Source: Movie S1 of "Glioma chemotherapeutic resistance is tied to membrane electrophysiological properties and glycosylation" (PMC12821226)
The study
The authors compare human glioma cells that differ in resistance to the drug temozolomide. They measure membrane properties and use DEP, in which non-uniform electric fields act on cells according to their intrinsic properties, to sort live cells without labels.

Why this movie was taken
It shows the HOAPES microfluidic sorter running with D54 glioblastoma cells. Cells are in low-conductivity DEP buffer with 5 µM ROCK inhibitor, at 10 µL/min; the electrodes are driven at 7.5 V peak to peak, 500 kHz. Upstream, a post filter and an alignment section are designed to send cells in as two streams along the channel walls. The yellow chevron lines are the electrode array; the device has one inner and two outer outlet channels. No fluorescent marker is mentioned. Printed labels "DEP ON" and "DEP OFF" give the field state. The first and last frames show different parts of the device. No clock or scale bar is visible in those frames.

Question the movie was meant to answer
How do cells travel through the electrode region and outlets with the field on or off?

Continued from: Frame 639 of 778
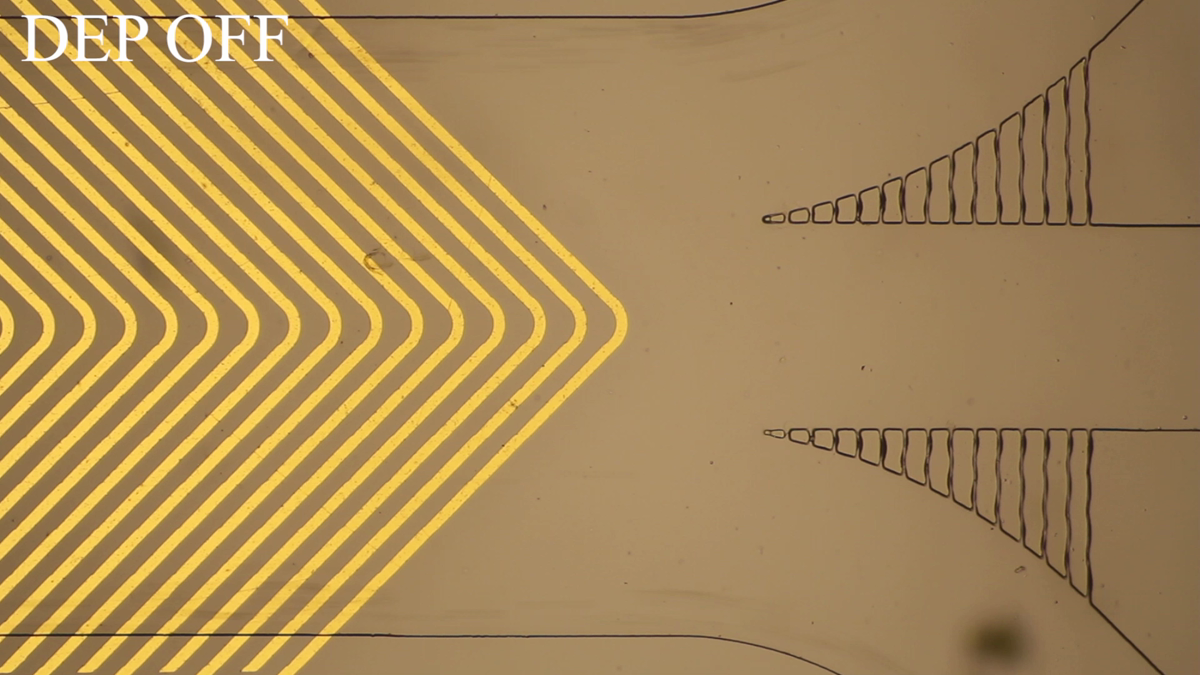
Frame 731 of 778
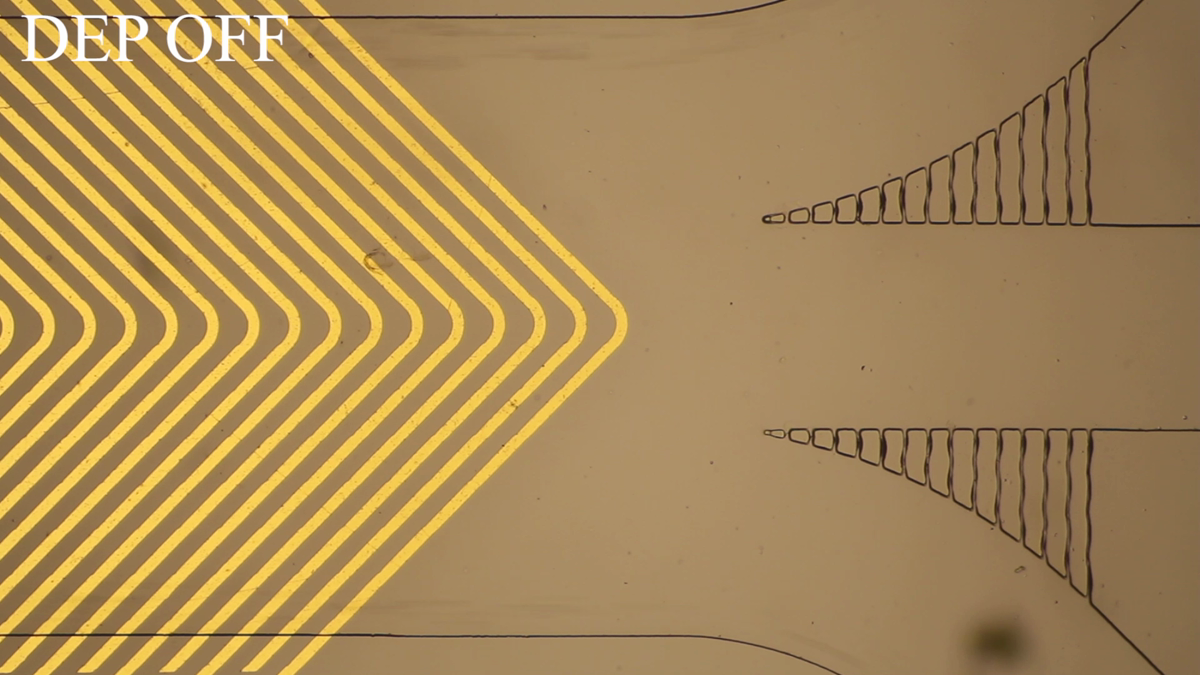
The D54 cells show no new behaviour: with the field off, they still travel along the walls without focusing. Faint smears come and go beside both walls, stronger at some moments and much fainter at others, as expected if cells arrive in irregular groups. The paler stream on one side now is within that variation, so it does not show a lasting fall in supply. The electrode tips stay clear, the route to the inner outlet is nearly empty, and nothing builds up on the metal.

The smearing itself is informative. Cells entering the array with the field on were also streaks, and many became sharp outlines only over the electrodes. Here they stay blurred across the whole array, with no sign that they slow or turn. They cover about twice as much distance per frame as the entering cells did with the field on, so flow, or the frame or playback rate, probably differed between the two pieces of footage. Speeds therefore cannot be compared directly. Faster flow alone could weaken focusing, but some inward drift would still be expected if strong attraction acted. Reversal in the same cells remains untested.

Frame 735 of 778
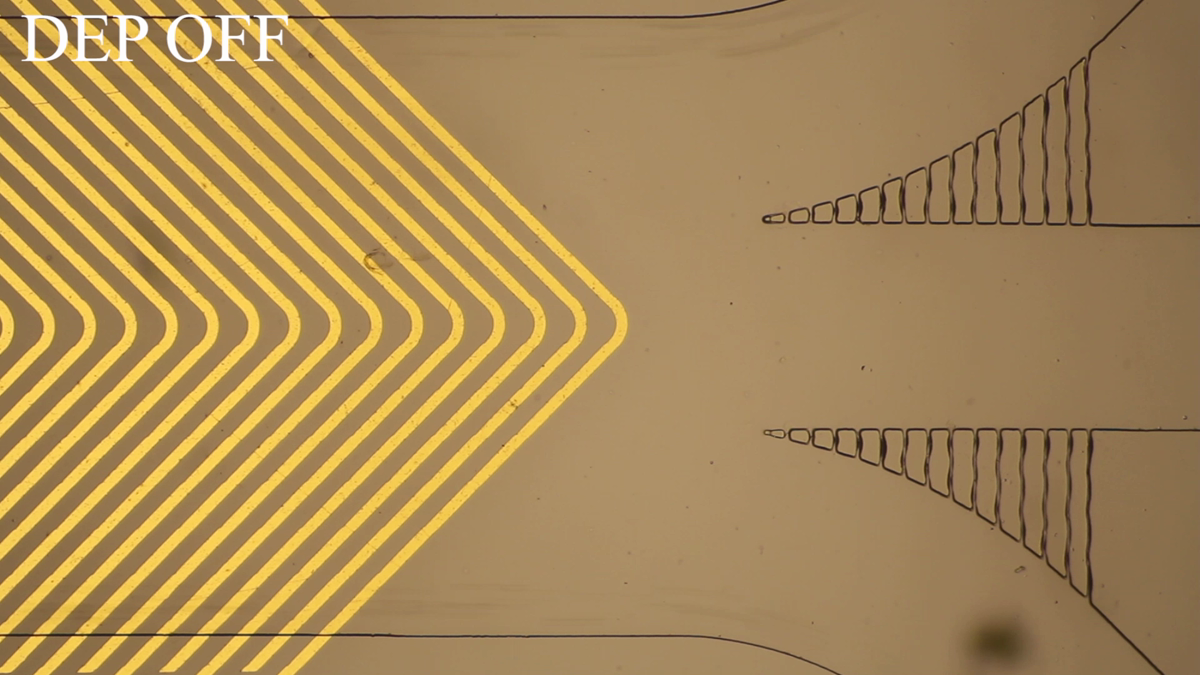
The D54 cells continue to follow the flow along both walls, and their behaviour with the field off has not changed. The smears differ from one moment to the next, so new cells are passing too quickly to be followed in the crowded streams.

Just beyond the array, on one side, fresh smears now curve outward with the widening wall. This is the path expected for cells that drag alone carries along diverging streamlines toward an outer outlet. On the opposite side, the smears run nearly parallel to the wall before the channel widens, still outside the divider. The stream that was pale has become clearer while the other has weakened a little. The two walls therefore vary separately over a few frames, which supports irregular arrival rather than a lasting loss of supply.

The electrode tips and the inner route are empty at this moment, so nothing suggests that unpolarized cells are held or steered inward. Cells in the streams still cannot be counted or traced into an outlet.

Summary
D54 cells are steered by induced polarization. At 500 kHz in low-conductivity buffer, the field probably passes the capacitive membrane and reaches the conductive cytoplasm, so cells are drawn to high-field electrode edges while drag pushes them downstream. On slanted electrodes, this balance slides them inward. With DEP on, cells entered along both walls, slowed over the first arms and gathered at the midline (frames 1-161). Once camera panning was allowed for, the midline band was a moving crowd and cells showed stop-and-go travel: groups were held, released and caught again (frames 169-181), producing dense packs and gaps. Some single and large cells were weakly deflected, while one very large body crept at an early tip as packs streamed past (frames 181-331). The focused band reached the last tips by frame 351, began leaving the array at 361 and passed between the dividers toward the inner outlet at 379-449. After a blank card, separate DEP OFF footage (frames 455-778) shows fast, faint smears along both walls that curve with the widening channel. The inner route was almost empty, crossed only by rare single streaks that kept straight paths (such as frames 535-545 and 589-599). No capture or build-up was visible.

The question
With the field on, most visible cells move from the wall streams to the midline and head for the inner outlet. Near the end of this footage, about 85% of the moving dark signal just past the array lies in the inner third; this is not a cell count, since slow cells weigh more. A minority stay off-centre, and some faint streaks bend toward an outer outlet (frames 425-449). With it off, nearly all of that signal (about 99%) stays in the wall streams heading for the outer outlets. The movie therefore answers the route question clearly for both states. It does not give sorting efficiency, follow cells fully into outlets or show switch-off in the same cells. Free cells also cover about twice the distance per frame in the field-off footage, so flow or playback rate probably differed. A companion movie of HOG-A glioma cells supports an electrical cause: the inner share falls from about 90% at 600-1000 kHz to under 40% at 100 kHz. Drug resistance cannot be compared here, since only D54 cells are shown.

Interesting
1. Large cells behaved very differently. Some slid inward along the metal; one crossed about 30 electrodes at fairly steady speed while drifting only about two spacings inward (frames 181-449); the largest crept less than half a spacing at an early tip (frames 203-273). Membrane capacitance, cytoplasmic conductivity, viability or height could differ, and some objects may be bubbles. I am sure of the different paths, unsure of the cause. Test with viability and DNA dyes, height-resolved imaging and single-cell electrorotation.

2. Groups were caught, released and recaptured, sometimes moving together (frames 173-181). Recapture suggests that they remained polarizable. Rounded tips are designed to release cells [PMC6853802], and neighbours may also trigger release. I am fairly confident of the cycle, less so of neighbour effects. Test by high-speed tracking at several cell densities and voltages.

3. Short chains spanned electrode gaps and tilted with each arm (frames 1-93), and no chains were seen with the field off. Dipole attraction probably forms them, as in other cancer cells near electrodes [PMC4094478], but adhesion could stabilize them, and clumping might carry poorly polarizing cells into the wrong outlet. Confidence is moderate. Test by switching the field off mid-run, chelating calcium to weaken cadherin adhesion, and diluting the cells.

